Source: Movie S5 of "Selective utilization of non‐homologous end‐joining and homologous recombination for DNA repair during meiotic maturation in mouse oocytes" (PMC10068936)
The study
The authors expose oocytes from three-week-old ICR mice to etoposide, which causes DNA double-strand breaks, and ask what two repair pathways do during meiotic maturation in culture. B02 (Rad51 inhibitor) blocks homologous recombination; SCR7 (DNA ligase IV inhibitor) blocks non-homologous end-joining.

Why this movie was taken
It is the control (CTL) for the live-imaging comparison with etoposide-treated oocytes, matured with solvent (DMSO) or B02. A living oocyte is filmed in a single panel. SiR-DNA labels chromosomes and SiR-tubulin labels spindle microtubules, each at 100 nM in the medium. The display is green and red/orange; the text does not say which colour is which in this movie, although the related 3D reconstructions show chromosomes in green. Frame interval and total duration are not stated, and no clock or scale is readable. The caption fits the frames, but the file itself carries no readable label.

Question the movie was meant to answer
How do the chromosomes and the spindle behave over time in a control oocyte during meiotic maturation?

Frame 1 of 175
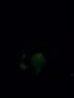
This system is a mouse oocyte dividing its chromosomes in meiosis I. A fully grown oocyte waits in prophase I with its paired homologues inside a large nucleus, the germinal vesicle. Released from arrest, it normally activates CDK1, dissolves the nuclear envelope and condenses its bivalents. With no centrioles, it builds its spindle from many microtubule-organizing centres, whose microtubules form a ball around the chromosomes and then sort into two poles. Once kinetochores are attached, the APC/C releases the homologues, and the spindle, brought to the cortex by actin, places one set in a small polar body. This control supplies the baseline for judging whether etoposide breaks, with or without Rad51 inhibition, disturb those steps.

The oocyte now holds its labelled material in one compact, rounded mass, with two smaller patches close beside it, and neither a two-poled spindle nor separated chromosome sets can be made out. That would suit an early stage, probably clustered chromosomes with the first microtubule assemblies around them, but an intact nucleus or a spindle seen obliquely remains possible. The side patches could be microtubule-organizing centres or material outside the oocyte. The signal is too faint and coarse, and the marker assignment too uncertain, to stage the cell firmly.

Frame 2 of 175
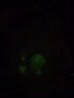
The oocyte shows no clear meiotic step over this single interval. Its labelled material stays in one rounded mass, with no elongation into a two-poled spindle and no split into two chromosome sets, so whatever stage it is in lasts longer than one frame.

The two side patches keep their places relative to the mass, which argues that they are real structures rather than noise. A third small patch, now a little more distinct at one end of the mass, was already present as a faint tail, so it is not a new assembly. Several foci around a central body would suit microtubule-organizing centres gathered near the chromosomes or nucleus, but that remains a guess: debris or material in neighbouring cells could look the same. The mass also looks slightly rounder and more even, a difference too small in so dim an image to read as chromosome movement or microtubule growth.

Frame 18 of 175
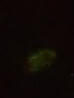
The oocyte has probably moved into spindle assembly, remodelling its rounded mass into a longer, broader body. The side patches keep their places beside the mass through most of this interval, then go in two steps: one fades while the other moves closer to the mass, and in the next image neither remains and the mass is broader on the side where they stood. The single mass then lengthens progressively along an oblique axis. The two labels also come to overlap across this body, with one extending slightly past the other at one end, though part of that rise is a brighter background.

In other mouse oocytes, microtubule-organizing centres are fragmented around nuclear envelope breakdown and later regroup into the two poles (PMC4501430); Ran-GTP promotes microtubule growth, and motors such as kinesin-5 push the microtubule ball into a bipolar array. The last patch's approach, and the loss of both just before elongation, fit that sequence and make fixed debris less likely, but merging was not seen, and a focus shift could also remove them. No focused poles or metaphase plate can be distinguished, and rotation could contribute to the lengthening. No chromosome sets have separated, so this is not evidence of anaphase.

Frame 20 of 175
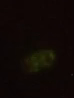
The oocyte rearranges material inside the early spindle-like body without yet resolving two poles. The body keeps its place and overall length but fills out on the side away from its earlier bulge. Its inner pattern is redrawn, with one brighter focus at one end, several smaller foci toward the other, and a dimmer pocket between them. One label still extends past the other at the same end, so that offset persists.

In other mouse oocytes, early prometaphase bivalents are pushed toward the surface of the microtubule ball and shuffled by motors and unstable kinetochore attachments before they congress. Scattered foci around a dimmer interior would suit that, though microtubule-organizing centres, rotation or a focal shift could look similar. No plate or separating sets can be seen.

The change comes in one jump after two almost identical frames, which probably repeat one acquisition, so the speed of the rearrangement cannot be read from it.

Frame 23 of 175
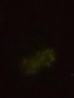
The oocyte is still reshuffling its early spindle without having settled on two poles or a plate. In one step the body slims on both flanks, so it looks longer and more oblique. The bright focus and broad signal at one end give way to at least half a dozen small foci, several arranged around a dimmer centre. The opposite end, where one label extends further, now carries two separate foci at its margin.

In other mouse oocytes, prometaphase bivalents are carried to the spindle surface and form a ring-like belt before biorienting. The foci probably include bivalents in such an arrangement, although 20 cannot be counted. The two marginal foci might be microtubule-organizing centres at a broad, unfocused pole. Sharper focus or a turn of the body could produce much of this change.

The body has not divided, so the spread of foci is not homologue separation. Images again come in near-identical pairs, supporting repeated acquisitions rather than biological pauses.

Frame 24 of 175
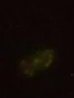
The oocyte is still rearranging its early spindle, and in this step foci gather along the margins of both ends of the body. Several separate foci at one end give way to a thin, curved line following that margin. The opposite end now carries about three foci in a loose row where two stood out before, while the middle loses its broad signal and keeps one main cluster. The body's length and oblique axis change little.

In other mouse oocytes, microtubule-organizing centres are sorted toward both ends of a barrel-shaped spindle, leaving broad poles. Foci lining opposite ends would suit the start of that sorting. Bivalents carried along the spindle surface could look similar, and a new focal plane or slight rotation could join separate foci into a line.

The ring-like bivalent belt I suggested at frame 23 is therefore less secure. No compact metaphase plate has formed, and the foci at the two ends cannot be read as separated homologues.

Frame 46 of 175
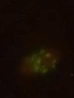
The oocyte is probably organising its bivalents around the middle of a forming spindle, but not yet aligning them on a plate. The foci first lie at both ends of the body, with a cluster between. Most then form a short band across it, leaving a couple of stragglers at one end. Later the foci spread again and end as a ring around a dimmer centre, with the smoother label filling that centre and extending past the ring at both ends. The discrete foci are therefore probably SiR-DNA and the smooth label SiR-tubulin.

In other mouse oocytes, bivalents form a prometaphase belt around the spindle before biorienting. A belt seen edge-on would look like the band, and tilted, like the ring, so rotation may explain the apparent respreading; lost and renewed attachments could too. This revives the belt I doubted at frame 24 and weakens my microtubule-organizing-centre reading of the end foci. The foci surround one region, so the homologues have not visibly separated.

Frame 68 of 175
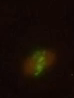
The oocyte is now congressing its bivalents to the equator of a two-sided spindle, reaching late prometaphase or early metaphase I. The scattered SiR-DNA foci draw in from the spindle ends and gather in two clusters on opposite flanks of its middle. They form a band, loosen briefly on one side, then tighten into an irregular plate with SiR-tubulin on both sides. This arrangement strengthens the marker assignment. The two clusters lay across the spindle axis rather than toward its poles, so they were probably a belt at the spindle surface in cross-section, not separating homologues.

In other mouse oocytes, chromokinesins and CENP-E help move bivalents to the equator, while Aurora B/C destabilises faulty attachments until homologues biorient. The loosening could reflect such correction, or spindle tilt. The plate's filled centre suggests bivalents moving inward from the belt, though a shifted focal plane could also produce it. The plate is still ragged, so complete biorientation cannot be inferred.

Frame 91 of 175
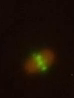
The oocyte has now brought its bivalents into a compact plate squarely across the spindle, so it has probably passed from late prometaphase into metaphase I. The SiR-DNA band first lies aslant to the spindle axis, with a group at one flank reaching toward a pole. That group is drawn in, and the band narrows and swings nearly perpendicular to the axis. The spindle turns much less, so simple in-plane rotation of the whole structure cannot explain this, although a tilt in depth could contribute. Frame 68 is therefore better read as late prometaphase than as early metaphase.

In other mouse oocytes, kinetochore attachments become stable late in meiosis I, and balanced pull on the homologues holds bivalents at the equator. The SiR-tubulin halves become slightly brighter and fuller, perhaps through microtubule growth or better focus, and their ends stay broad, as expected without centrioles. One bright focus remains distinct at the plate's edge but on its line, and no homologues have separated.

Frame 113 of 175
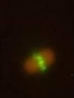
The oocyte is holding metaphase I: its bivalents stay on one plate across the middle of a stable bipolar spindle, which strengthens the staging I gave at frame 91. The plate tilts slightly and recovers, and its faint outer edge bends and straightens, as expected if bivalents jostle under balanced pull, though small turns of the spindle would look similar. The bright focus at the opposite edge gradually becomes less distinct and closer to its neighbours, while the plate's centre becomes brightest, so a peripheral bivalent may have settled inward or shifted in depth.

In other mouse oocytes, Rec8 cohesin on the arms keeps homologues joined through chiasmata until the checkpoint weakens and APC/C triggers separase. The unsplit SiR-DNA plate suggests that cohesion persists. The SiR-tubulin halves are slightly brighter, but the spindle neither lengthens clearly nor travels in the image plane. With the cortex invisible, its approach to the division site cannot be judged.

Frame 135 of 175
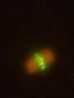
The oocyte is still holding metaphase I, with its bivalents on one unsplit plate and the spindle keeping about the same length and axis. The plate's bent outer end straightens early, loosens slightly, then comes back into line, so the bivalents are probably still making small movements under balanced pull. A focus at the opposite edge becomes distinct again, which weakens my frame 113 suggestion that a peripheral bivalent had settled inward; a change in depth is more likely.

By the end, the SiR-DNA plate breaks up into clearer foci, with short streaks running obliquely across it. In other mouse oocytes, bioriented bivalents are stretched along the spindle axis by opposing kinetochore fibres while chiasmata hold them, so the streaks may be individual bivalents under tension. Sharper focus could also reveal them. No gap crosses the plate, so this is not early anaphase. SiR-tubulin brightens slightly in both halves, from more polymer, continued dye uptake or better focus.

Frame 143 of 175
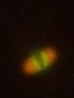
The oocyte has entered anaphase I: its homologues have come apart and are moving toward opposite poles. The SiR-DNA plate stays single, with only small shifts among its foci, then is replaced in one step by two roughly parallel bands. This abrupt, coordinated split supports the metaphase I staging and suggests that most bivalents were correctly bioriented beforehand.

In other mouse oocytes, APC/C destroys securin and cyclin B1, freeing separase to cut arm Rec8, while SGO2-PP2A protects centromeric cohesin so sister chromatids travel together. The spindle lengthens by about a seventh in the same step, which could account for roughly half or more of the gap between the bands; poles moving apart and shortening kinetochore fibres therefore both appear to contribute. In other mouse oocytes too, the spindle elongates during the first part of anaphase I while chromosomes are already moving poleward (PMC6168559). Each band is dimmer than the plate, as expected when the DNA is divided, though motion or focus may contribute. Faint signal remains between them, but no discrete laggard or bridge can be distinguished. SiR-tubulin now forms a smoother, more continuous body, brighter toward the poles. No polar body is visible yet.

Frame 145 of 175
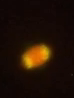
The oocyte has moved into late anaphase I: its two homologue sets have reached opposite ends of the spindle. The SiR-DNA bands more than double their separation in a single step and now form curved caps, while SiR-tubulin no longer extends clearly beyond them. The whole spindle gives back most of the lengthening it gained at anaphase onset, so this step is mainly anaphase A, with shortening kinetochore fibres bringing the chromosomes to the poles. Tilt in depth could hide some pole separation.

SiR-tubulin now fills and brightens the space between the sets. In other dividing cells, falling CDK1 activity lets PRC1 and kinesins bundle overlapping microtubules into a central spindle that helps place the cleavage furrow. A similar array is probably forming here, although better focus could add brightness. No discrete laggard or bridge can be seen, but faint DNA could be masked. The spindle also shifts mostly sideways to its axis, through its own movement or that of the oocyte. No furrow or polar body is visible.

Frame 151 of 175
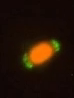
The oocyte finishes carrying its homologue sets to the spindle ends and then probably begins anaphase B, while building a central spindle between them. SiR-tubulin fades around the DNA and concentrates in a dense oval between the sets, which strengthens the central-spindle reading at frame 145; better focus alone would not dim the poles while brightening the middle. The oval is near display saturation, so its true gain cannot be judged.

The two SiR-DNA crescents keep separating in steps, ending roughly 1.7 times as far apart, beyond the oval's ends. In the first step they gain distance without the whole apparatus lengthening, so this is still movement to the poles; afterwards the ends move outward with them. The bright oval does not lengthen, so the sets move away from its ends rather than being carried by its visible growth. In other dividing cells, kinesins slide PRC1-bundled antiparallel microtubules apart, and kinetochore fibres disassemble as CDK1 activity falls. Sliding could act here too, through microtubules too dim to see beside the oval. One set makes nearly all the net movement while the other stays almost in place, so one end may be held, or the oocyte may be drifting. Neither can be assigned to the polar body without a visible cortex. No bridge or laggard is evident, though the bright midzone could mask one.

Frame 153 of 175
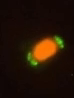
The oocyte has paused the separation of its homologues and now carries the whole anaphase apparatus along, mostly in the direction of its own long axis. After an almost identical image, both SiR-DNA sets and the SiR-tubulin oval shift together in one step, while the gap between the sets stays about the same. The trailing set, nearly still at frame 151, now moves too, so a firmly held end looks less likely.

In other mouse oocytes, the loss of CDK1 activity at anaphase triggers formin-driven actin assembly in the cytoplasm, which pushes the spindle into the cortex and raises the polar body protrusion; blocking Arp2/3 usually leaves this movement intact (PMC6168559). Such a push could act here toward the leading set. A faint haze around the apparatus, probably the oocyte's cytoplasm, does not follow the shift clearly, which argues against drift of the whole cell, but rolling in depth would look much the same. The leading set becomes flatter and the trailing one resolves into two groups around its curve, probably through small turns or focus rather than lagging chromosomes. The midzone remains dense and unconstricted, so no furrow has visibly pinched it.

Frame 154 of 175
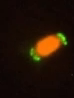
The oocyte keeps carrying its whole anaphase apparatus toward the leading homologue set without visibly pulling the sets farther apart. Both SiR-DNA crescents and the SiR-tubulin midzone shift together again, mostly along the spindle axis with some sideways movement, and the gap between the sets hardly changes. The faint haze that probably marks the oocyte's cytoplasm still fills the side the apparatus is leaving, so the apparatus is more likely moving within the cell than drifting with it. Rolling of the oocyte in depth remains possible alongside an actin-driven push on the spindle.

The leading set curves around its end of the midzone again, so its flattening at frame 153 was probably a passing turn or focus change. The trailing set keeps its two groups, making them more likely a real arrangement of chromosomes around that end, though still not laggards. The midzone looks slightly slimmer, perhaps from microtubule compaction or a small tilt. It has no local waist, so furrow ingression is still not evident.

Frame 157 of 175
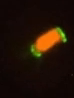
The oocyte is probably starting to compact its central spindle as it nears cytokinesis, while homologue separation stays on hold. After three almost identical images, the SiR-tubulin midzone becomes about a tenth narrower and about a tenth longer in one step, reaching closer to the sets, and dips inward along one flank, close to the leading homologue set. The gap between the SiR-DNA sets shortens only slightly. In other mouse oocytes, midzone narrowing marks the second phase of anaphase I, before marked furrowing (PMC6168559), and centralspindlin and Ect2 then activate RhoA around the midzone, so that the actomyosin ring squeezes these microtubules as the polar body forms. A one-sided dip could be the start of that squeeze, but a tilt in depth could also produce it, and no furrow or polar body can be seen.

The whole apparatus shifts again, now more across its axis than along it, while the faint cytoplasmic haze shows no matching shift. The sideways movement weakens a simple push toward the leading set, and favours the spindle being displaced or turned within the oocyte, or the oocyte rolling in depth, over drift of the whole cell. The leading set is flatter again, and the trailing set's two groups look more continuous, so neither suggests lagging chromosomes.

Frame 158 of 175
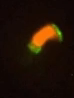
The oocyte is now bending its central spindle, probably because cytokinesis has begun to press on it from one side. The shallow dip I noted at frame 157 deepens in one step into a broad concavity on the same flank. The opposite flank bows outward, and the SiR-tubulin midzone narrows further. A tilt in depth could shorten a straight body but would not curve it, so that explanation for the dip is weaker.

In other mouse oocytes, the RhoA-driven actomyosin ring closes around the midzone as the polar body forms, and an unevenly ingressing furrow could bend the microtubule bundle this way. Buckling of the midzone between resisting ends is also possible, and fits the SiR-DNA sets coming about a tenth closer together. With no matching dip on the other flank and no visible membrane, a furrow remains inferred.

The trailing set becomes a smaller, dimmer cup as its two groups blend, through compaction, turning or focus. No lagging chromosome is apparent.

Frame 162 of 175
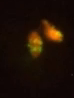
The oocyte has probably completed furrowing, splitting its central spindle and enclosing one homologue set in the first polar body. The SiR-tubulin midzone first folds into a sharp elbow, then in one step gives way to two bodies, separate except for perhaps a very faint thread. This makes a furrow more likely than simple buckling at frame 158, though no membrane is visible and final abscission cannot be judged.

The formerly trailing SiR-DNA set now lies inside an elongated SiR-tubulin body that extends beyond it on both sides, probably the start of the meiosis II spindle in the oocyte. In other mouse oocytes, CDK1 activity rises again without DNA replication, and microtubules reassemble around the sister-chromatid pairs. Two SiR-DNA rows with a dimmer gap suit a tilted belt better than an immediate second anaphase. The formerly leading set stays at the far edge of a dense, tapered tubulin mass, probably the polar body, whose point may be midzone remnant.

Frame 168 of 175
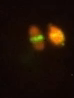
The oocyte has assembled a meiosis II spindle and brought its remaining chromosomes to the equator, so it has probably reached metaphase II. The two SiR-DNA rows become a ring-like belt, then a ragged band, and finally one bright, compact plate, with blunt SiR-tubulin halves on either side. This confirms the tilted belt over a second anaphase at frame 162, although turning edge-on may add to the narrowing. The spindle hardly changes length, so the main change is congression within it. If the frame interval is constant, that took far fewer frames than in meiosis I.

In other mouse oocytes, Emi2 restrains APC/C and holds metaphase II until fertilisation; arrest cannot yet be judged here. The spindle lies side-on to the probable polar body, as expected of one parallel to the cortex. There, the tubulin mass rounds up and loses most of its point, probably as midzone remnants retract, and the faint thread is no longer visible. Its SiR-DNA shows no plate, only overlap within the mass and a small edge focus.

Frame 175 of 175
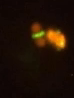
The oocyte is holding metaphase II as the movie ends, with its remaining chromosomes on one unsplit plate. The SiR-DNA band becomes thinner and sharper while the spindle hardly changes length, so sister pairs probably align more tightly under balanced kinetochore pull, though a more edge-on view could add to this. That fits the arrest known in other mouse oocytes, but only a few distinct images cover it, too few to demonstrate arrest.

The probable polar body keeps reshaping: its SiR-tubulin mass rounds up, then elongates toward the meiosis II spindle and bends in along one flank. This weakens my frame 168 idea of steadily retracting midzone remnants; continued microtubule remodelling or turning of the polar body is likelier. Its SiR-DNA overlap shifts to the far end, with small foci at the margins, and forms no plate.

This control thus apparently completes meiosis I without a visible laggard or bridge and reaches metaphase II.

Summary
The mouse oocyte divides its homologues with a spindle built without centrioles, keeping one set and placing the other in a small polar body. No clock is readable, so times are frame numbers, and many images are near-repeats. The oocyte begins with a compact labelled mass that cannot be staged firmly (frame 1), which lengthens into an early spindle-like body by frame 18. Scattered SiR-DNA foci, probably bivalents, form a belt (frame 46), gather near the equator (frame 68) and make a plate by frame 91. The bipolar spindle holds metaphase I through frame 135. Homologues separate abruptly by frame 143, as the spindle lengthens by about a seventh, and reach the poles of a shorter spindle by frame 145. A dense SiR-tubulin midzone, probably the central spindle, then fills the space between them; they move farther apart although its bright core does not lengthen (frame 151). It later narrows, bends and divides (frames 157–162), probably through cytokinesis. The retained chromosomes form a new plate by frame 168 and hold it to frame 175, apparently at metaphase II.

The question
The movie answers the question clearly for the main sequence and partly for its details. In this control, bivalents congress to one plate on a bipolar spindle (frames 46–91), which persists without visible splitting (frames 113–135). Homologues then separate together without a discernible laggard or bridge (frames 143–151). The spindle becomes a dense midzone that divides, and a smaller meiosis II spindle aligns the retained chromosomes (frames 162–175). Durations cannot be given, nuclear envelope breakdown is not resolved, and polar body extrusion is inferred because no membrane is visible. Faint DNA bridges could be hidden by the bright midzone. One oocyte cannot show variation or the effects of etoposide or B02.

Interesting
First, the anaphase apparatus travels about half a metaphase spindle length while the homologues separate or pause (frames 143–157). A faint haze, probably the cytoplasm, does not travel with it, so drift of the whole oocyte is unlikely, though rolling in depth is not excluded. In other mouse oocytes, formin-driven actin assembly pushes the spindle after anaphase onset, largely without Arp2/3 (PMC6168559). Confidence is low to moderate; a membrane marker, F-actin imaging and formin inhibition would test it.

Second, the probable polar body keeps a SiR-tubulin mass brighter than the metaphase II spindle and changes its shape without forming a plate (frames 168–175). The etoposide-treated oocyte without B02 (Movie S6) shows a similar bright mass, so it is not peculiar to this cell. Long-lived midzone microtubules could be inherited there, or microtubules could keep assembling. The observation is fairly secure, its cause uncertain, since SiR-tubulin itself stabilises microtubules. EB3 imaging, photoactivatable tubulin and a cold-stability assay could separate these.

Third, alignment takes far fewer images in meiosis II than in meiosis I (about three distinct images in frames 162–168 against about 35 in frames 24–91). In other mouse oocytes, spindle formation takes 4–6 hours in meiosis I but less than one in meiosis II (PMC7253481), so sister pairs may meet a spindle that bipolarises and attaches faster. Confidence is moderate because the frame interval may vary; timestamped three-dimensional kinetochore tracking in many oocytes would test it.

